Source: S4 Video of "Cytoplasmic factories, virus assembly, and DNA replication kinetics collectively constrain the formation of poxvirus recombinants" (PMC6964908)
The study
Vaccinia, a poxvirus, replicates its DNA in the cytoplasm in structures called factories, each starting from a single infecting particle. The authors use light and electron microscopy to follow factories in infected cells and ask what affects the mixing of DNA from different factories.

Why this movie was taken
It is the live-cell part of a correlative light and electron microscopy experiment; the same cell was afterwards fixed and serially sectioned for scanning electron microscopy. BSC40 cells (monkey kidney line) make eGFP-cro, a fluorescent protein that binds DNA, and were infected with vaccinia virus. Single panel, spinning-disc confocal, shown in inverted grey, so darker means more eGFP-cro signal. The compact dark bodies are factories; the large pale oval is not labelled. The printed clock is hours:minutes after infection, from 03:55 to 05:43. No scale bar is shown; the frame interval is not stated.

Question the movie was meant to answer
How do the factories in one cell behave over this period, in position, size, shape and relation to one another?

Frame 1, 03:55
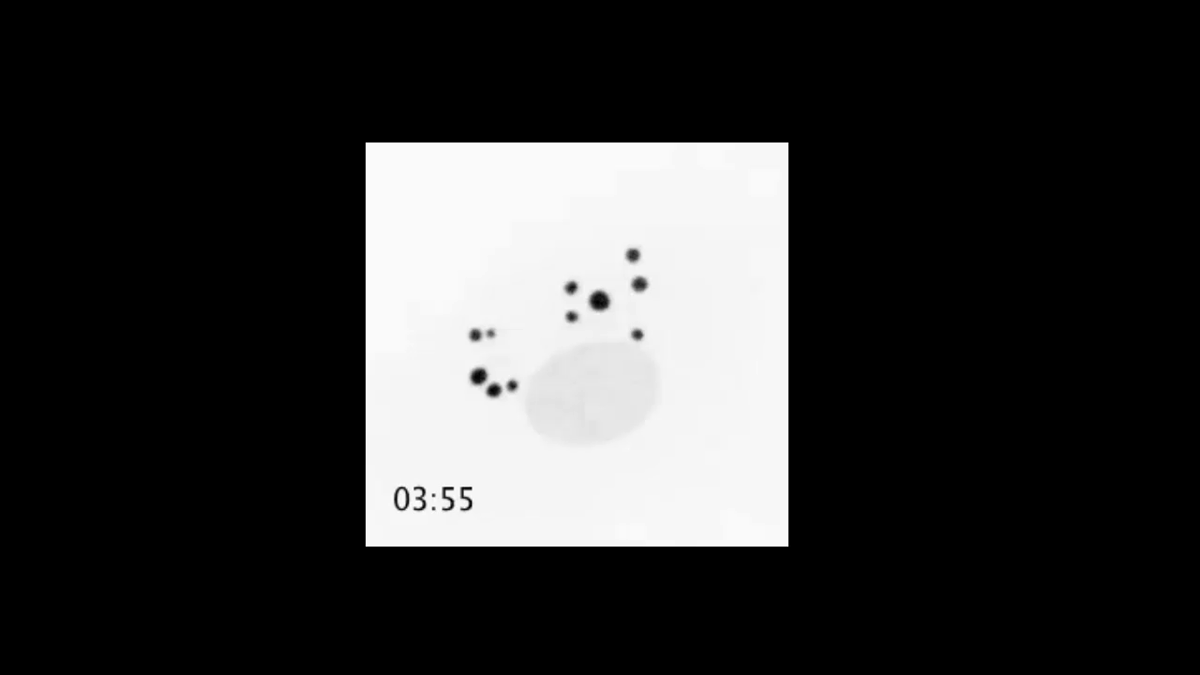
At nearly four hours after infection, this BSC40 cell is replicating vaccinia DNA at several separate cytoplasmic sites. Poxviruses bring or encode their own replication and transcription enzymes, so they copy their genomes without entering the nucleus. In other work, each incoming core releases its DNA, which is copied in a compact factory, often wrapped early on by endoplasmic reticulum. The cell's eGFP-cro binds DNA and concentrates on these genomes. The faint, smooth oval is almost certainly the nucleus, where the reporter binds host chromatin, far less intensely than it marks viral DNA.

Eleven factories are distinguishable, suggesting at least eleven productive particles if each founded one and none has yet fused. All are rounded with sharp edges, and they sit along one side of the nucleus in loose groups. Their sizes and signals differ severalfold, from a faint speck to one large body, probably because genomes were uncoated or began replicating at different times, although focal depth could contribute. Two factories beside the nucleus nearly touch yet stay distinct.

The experiment asks whether such neighbours grow, move, collide and merge. Genomes from different particles can recombine only if their DNA meets, so any boundary between factories matters.

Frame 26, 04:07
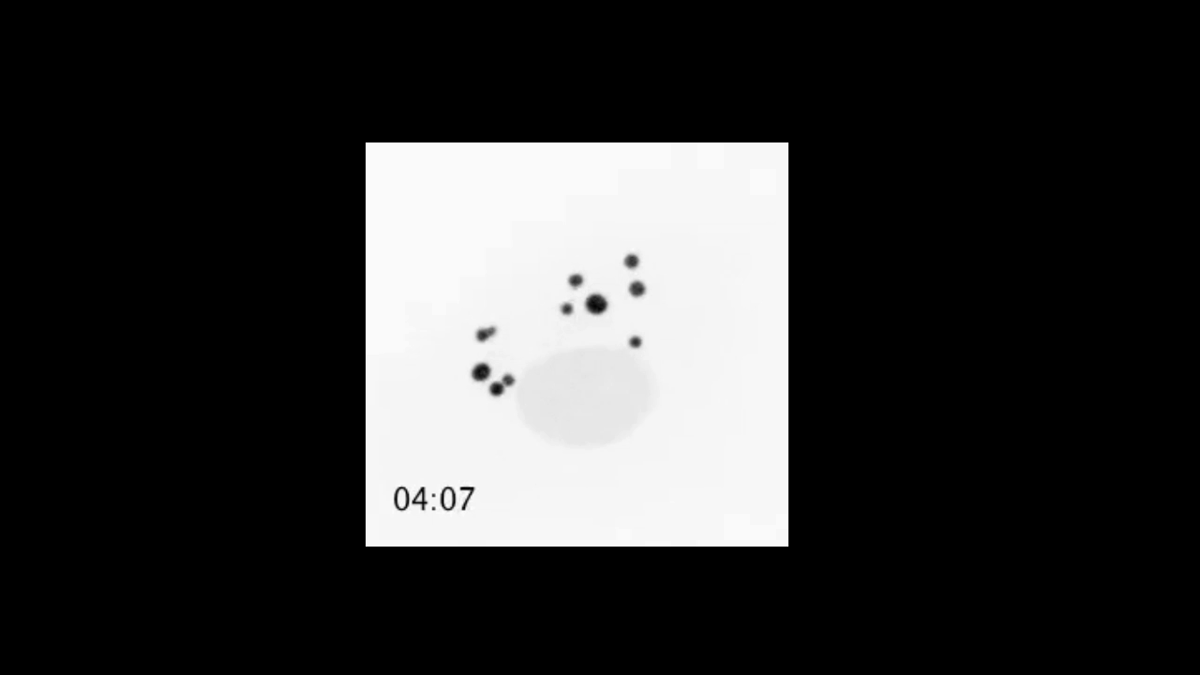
The factories are being moved about within the cytoplasm, and two pairs have come into contact without merging into one body. The faintest factory first drifted away from its partner, then reversed and now abuts it. In the trio near one end of the nucleus, the small inner factory closed on its middle neighbour until their edges met, while that neighbour and the larger factory beyond it, which nearly touched before, moved slightly apart.

Neighbours moving in different directions cannot be explained by drift of the whole cell alone, although the nucleus also shifted and turned a little. The reversal looks more like jostling by cytoplasmic flow, organelles or intermittent motor pulling than steady attraction, but eGFP-cro cannot tell these apart.

Each touching pair still shows two lobes, so all eleven factories remain distinguishable. Contact has not yet produced visible coalescence; ER membrane between them could be a barrier, or they may overlap only in projection. The isolated factories widened by only about 3–12% in twelve minutes, so growth is just beginning to show.

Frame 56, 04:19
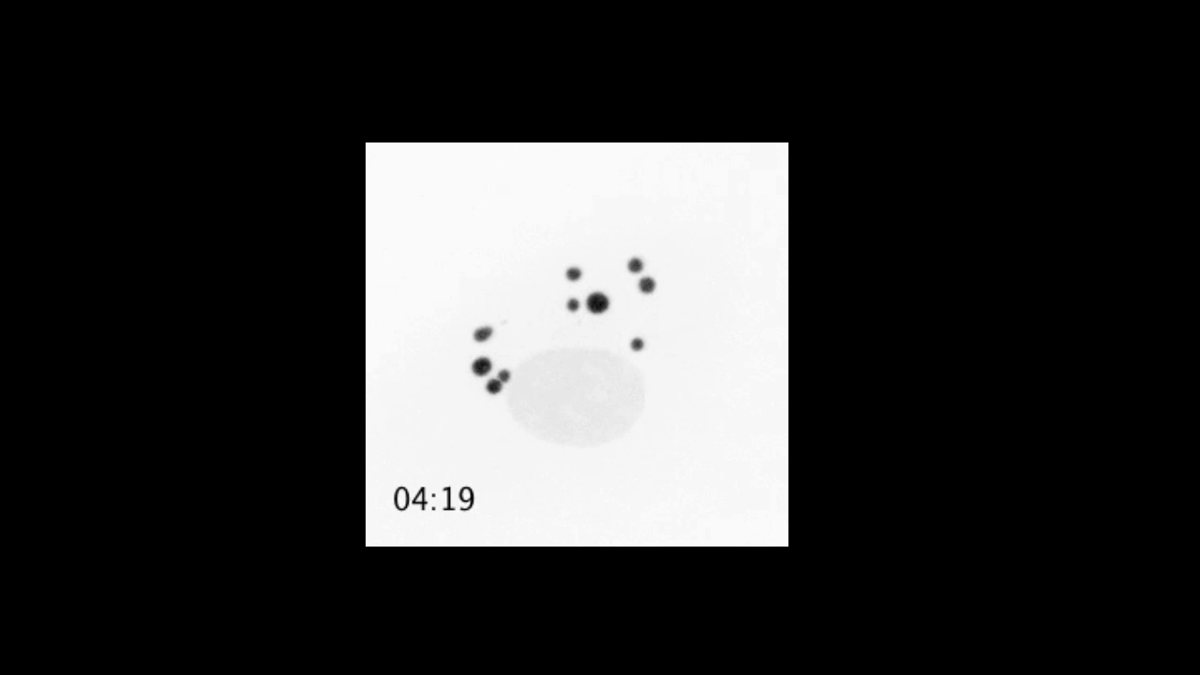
The faintest factory and its neighbour appear to be coalescing, the first likely fusion in this cell. The notch between them became shallower within minutes of contact and was nearly gone by 04:15; they now form one short oval with more even eGFP-cro signal, leaving ten separate large bodies. The joined body shortened but has not rounded up, as might be expected if viscous, DNA-rich material were relaxing slowly, perhaps after an ER barrier opened. One marker cannot show whether the two genome populations have mixed, and overlap in projection remains possible. A much fainter fleck appeared at the pair's outer end and now lies clear of it. It may be a scrap of viral DNA shed from the pair or a tiny separate body.

Contact alone does not commit factories to fusion. The small inner factory of the trio separated from its middle neighbour, leaving a clear gap at 04:15, then touched it again while keeping its own outline. Elsewhere, the largest factory and its small neighbour drew closer, as did the two outermost factories, without merging. The isolated factories are now roughly a tenth wider than at 03:55, which fits replication continuing within each one.

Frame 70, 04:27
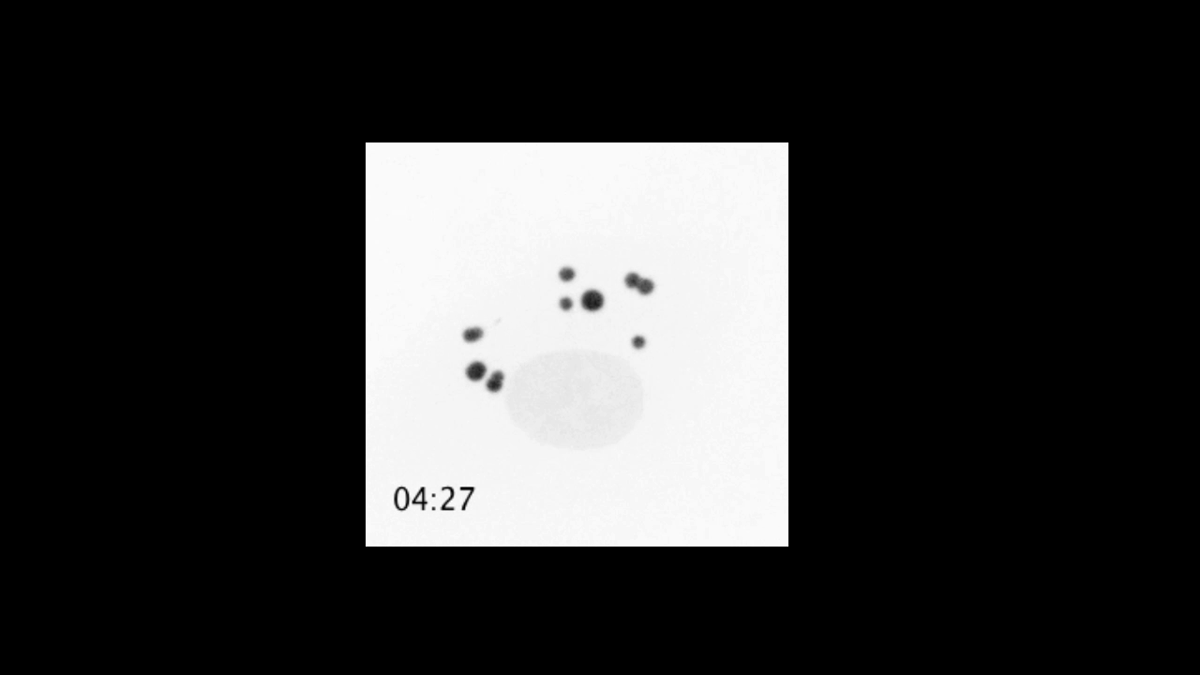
The factories are still being brought together, and two pairs are now in closer contact, but neither has become a single body. The two outermost factories closed their gap by 04:23. They then swung around each other with their spacing unchanged, as if they were adhering or held in a shared pocket of cytoplasm, and a clear notch still separates them. The small inner factory of the trio pressed progressively further into its middle neighbour, leaving two unequal lobes. This could be early coalescence, or one body sliding over the other in projection.

The pair I described as coalescing remains an elongated oval and now looks faintly two-lobed, so fusion there is less certain than I suggested, and the count of ten is provisional. A freely flowing droplet would be expected to round up. Viscous DNA-rich contents or residual ER between the lobes could both slow that. The largest factory and its small neighbour moved slightly apart, so proximity alone does not lead to contact.

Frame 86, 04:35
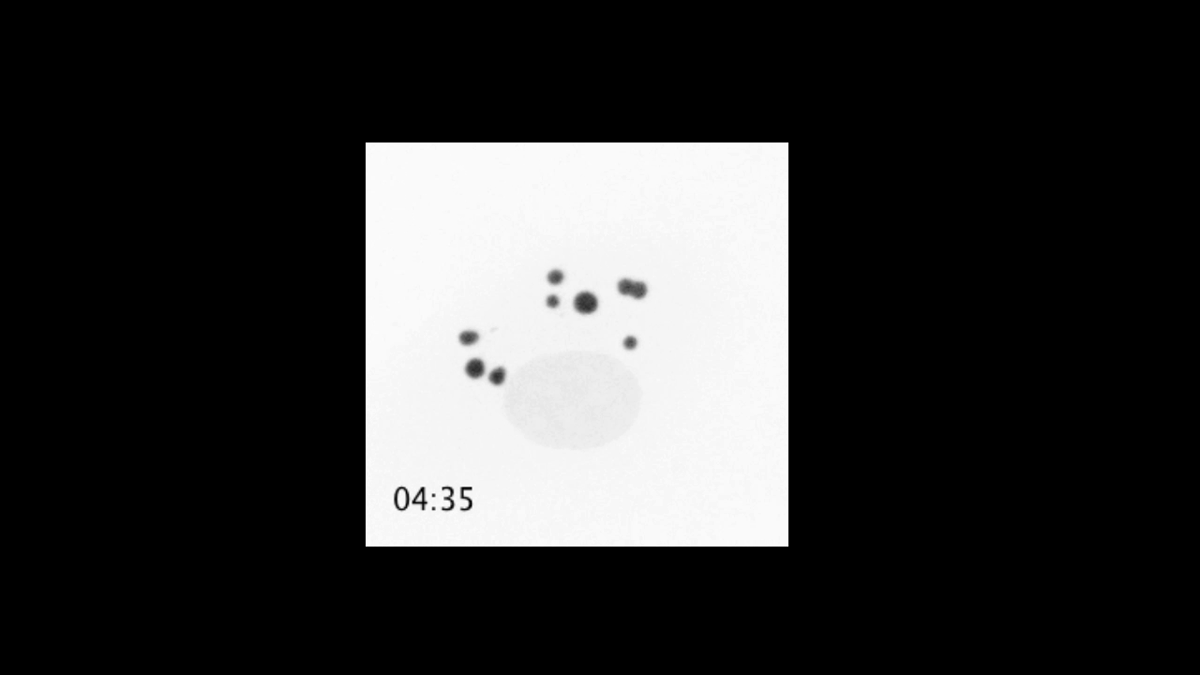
The small inner factory of the trio is still moving over its middle neighbour rather than fusing with it. By 04:31 it had partly pulled back out and the two lobes were clearer. By 04:35 the pair forms one compact body with only a slight bulge, but its total eGFP-cro signal has fallen by about a quarter in these four minutes, while the large factory next to it lost only about a twentieth. Two factories that had merged in the focal plane should keep their combined signal. One of them has therefore probably swung behind the other, partly out of focus, so the compact outline is no evidence of a common interior.

The faintest pair has lost its hint of two lobes and is now a smoother, shorter oval with steady total signal, which strengthens the case for slow coalescence there. The two outermost factories kept turning together but remain notched. That leaves nine outlines if the joined pairs count once. The largest factory's small neighbour moved away toward another factory, so encounters still look haphazard.

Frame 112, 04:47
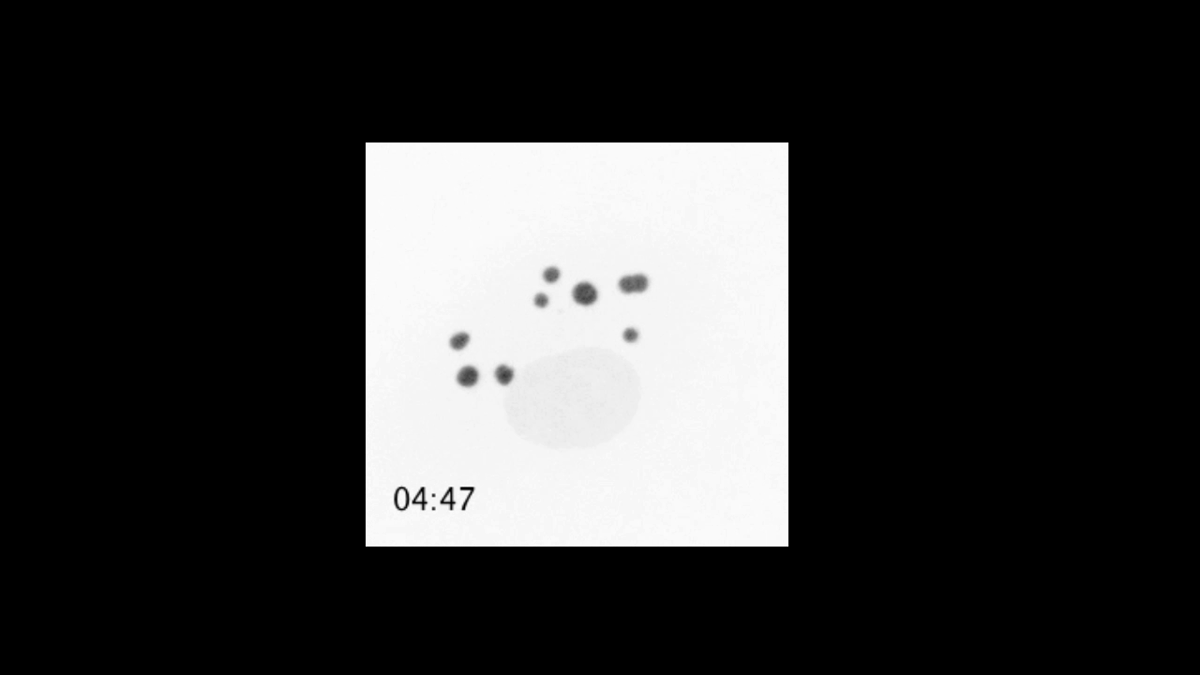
The two factories beside the nucleus are held together but have not settled into one body. By 04:39 two unequal lobes had reappeared and much of the pair's lost signal had returned, as expected if a hidden factory rolled back into focus. The pair then smoothed into an oval by 04:43 and is now compact but bulging. Rolling over one another, with a barrier such as ER membrane still between them, explains this better than a sudden merger, though partial fusion between stiff contents remains possible. They travel as a unit, moving away from the larger factory beyond them and up against the nucleus.

The faintest pair rounded briefly, then lengthened again. A tumbling oval would do this. Its faint fleck returned, was joined to it by a thin strand at 04:43, and is gone now, so it was absorbed or left focus. The two outermost factories kept swinging around each other, with a shallow notch still visible. The largest factory's small neighbour moved farther away.

The isolated factories are now 20–35% wider than at 03:55. Their eGFP-cro is thinner per area but its total has not fallen, while the nucleus has dimmed by more than a quarter. That fits reporter spreading through, or moving onto, expanding viral DNA better than bleaching alone.

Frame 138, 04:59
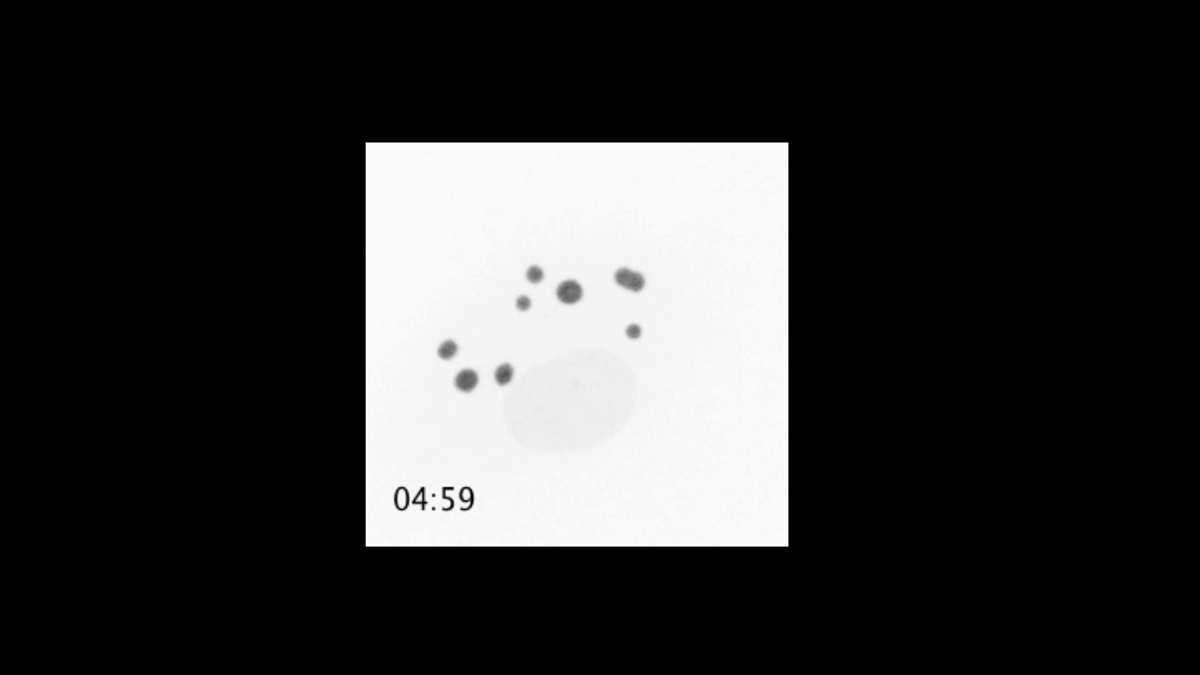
The two factories beside the nucleus still behave as bound but separate bodies. By 04:51 the smaller had swung out as a distinct lobe with a clear notch. It was hidden in a compact shape by 04:55, when the pair's total signal fell again by about a sixth, and is now part of a smooth oval. That lobe after more than fifteen minutes of close contact is strong evidence against complete fusion before 04:51. A boundary such as ER membrane, or stiff contents, probably keeps them apart, so the smooth outline may just be another viewing angle.

The outermost pair reversed its rotation, swinging back by roughly 30 degrees, which suits jostling better than steady turning. Its notch looks shallower, but the lobe centres are no nearer, so fusion is not established. The largest factory and two small neighbours moved together away from this pair, suggesting that a shared region of cytoplasm carries them. Those two neighbours approached by 04:55, then parted without touching. The faintest pair remains oval. The isolated factories each widened by about 4–9%, which fits continuing DNA replication, while eGFP-cro per area keeps falling.

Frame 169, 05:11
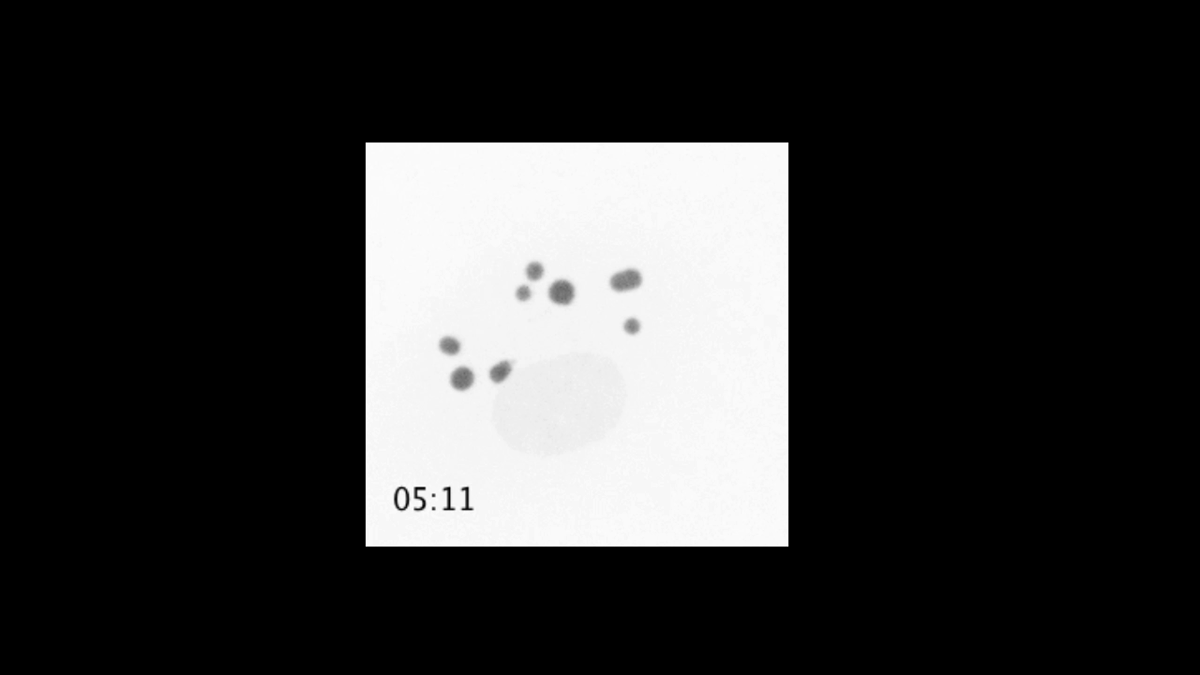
The two factories beside the nucleus are being drawn out rather than rounding up. By 05:03 a small point had appeared on the side facing the nuclear rim; the pair then lengthened, and by 05:11 it has a blunt lobe and a faint tapering tail. If the tail is viral DNA leaving the main body, the contents are deformable, perhaps pulled by a motor or attached membrane, or squeezed through a gap in surrounding ER. A small hidden or out-of-focus body could look the same. The nucleus shifted toward this pair, so local crowding may contribute. None of this shows that the pair has fused.

Elsewhere, the largest factory and its two small neighbours drew closer together without touching. The outermost pair swung back in its original direction by nearly 40 degrees, its lobe centres no nearer despite the fading notch. The faintest pair also turned but stayed slightly oval. Its length is now about 1.2 times its width, against nearly twice at first contact, so over an hour it has relaxed slowly toward a single round body, as stiff or viscous merging contents would. The isolated factories enlarged only slightly, by up to about 6%.

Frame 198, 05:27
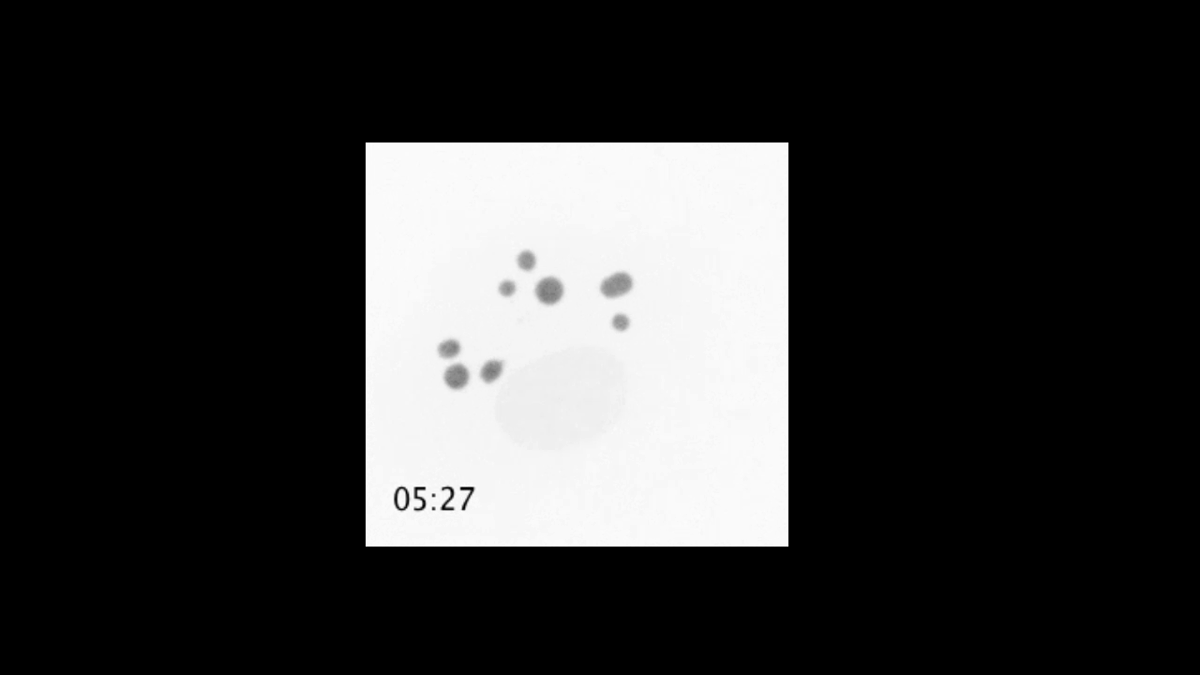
All the isolated factories look more swollen, large and small alike, which fits DNA replication continuing inside each body. Since 05:11 each has widened by roughly 5–10%, while keeping round, sharp edges. eGFP-cro signal per area fell further, but much of that fall matches the same reporter spread over a larger area; loosening of the DNA, bleaching or a focus change could contribute.

The outermost pair has become a broader oval with only a trace of its notch. Its lobe centres have stayed about as far apart as at 04:47, while each lobe has widened. Two swelling neighbours filling in the groove between them would look the same as coalescence, so the smoother outline is weak evidence for a merger. Beside the nucleus, the tail persisted through 05:19, then shortened to a small point as the body became stubbier. Recoil of deformable contents or a hidden lobe turning out of view would both explain this.

The faintest pair closed on the large factory beside it after 05:15, nearly touching by 05:27. In contrast, the largest factory and its two small neighbours spread apart, so their earlier approach was reversible. A few very faint flecks lie between the largest factory and the nucleus; their nature is unknown.

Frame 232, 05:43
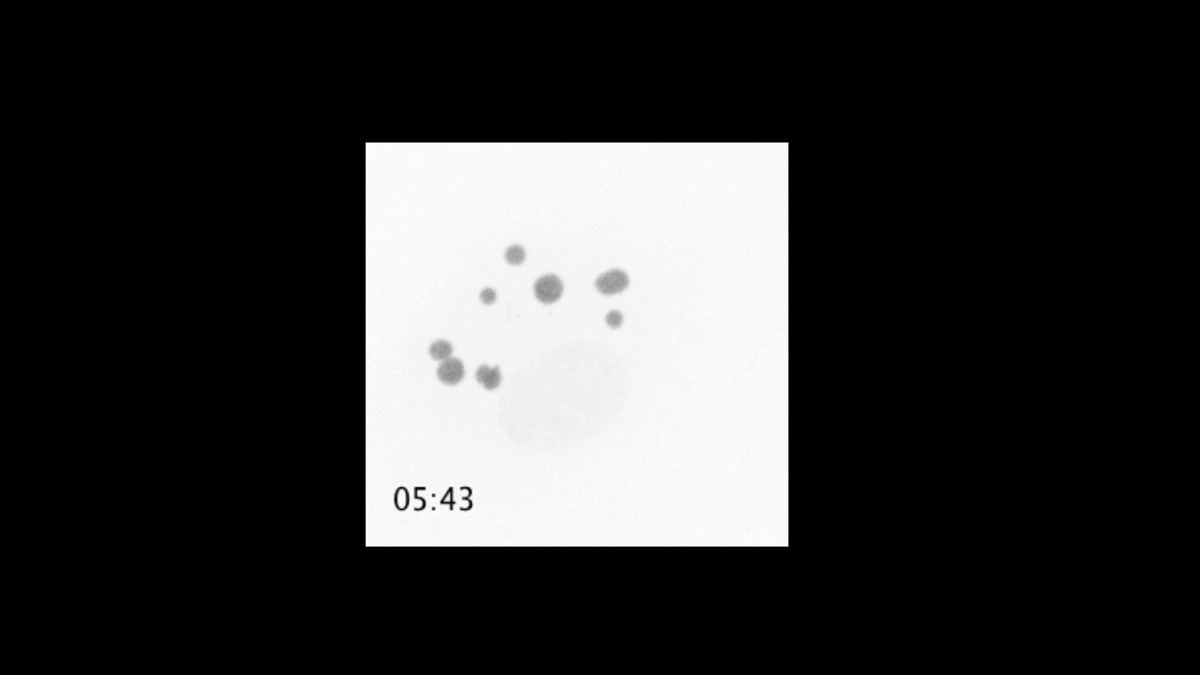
The two factories beside the nucleus have still not merged fully, even after more than an hour of nearly continuous close contact. Their stubby body opened by 05:43 into two unequal lobes with a notch, plus the small point that had persisted beside the nucleus. Separate contents behind an ER boundary, or stiff contents joined only partly, would explain this. A third lobe could also mean a deformed factory, so the lobes cannot be assigned to the original pair.

The faintest pair came into contact with its large neighbour by 05:39. They remain two clear lobes, so this is contact, not fusion. The pair itself is now nearly round, and its two halves drew together as it grew, which makes it the best candidate for coalescence. The outermost pair shows no notch but is still clearly oval. Its lobe centres have come only slightly closer since 04:47 while each widened, so swelling side by side explains it nearly as well as merging.

The isolated factories are still widening, and the largest factory's two small neighbours moved further away. In this cell, then, encounters are common and coalescence is slow or uncertain. The later electron microscopy could test for membranes between lobes; eGFP-cro cannot.

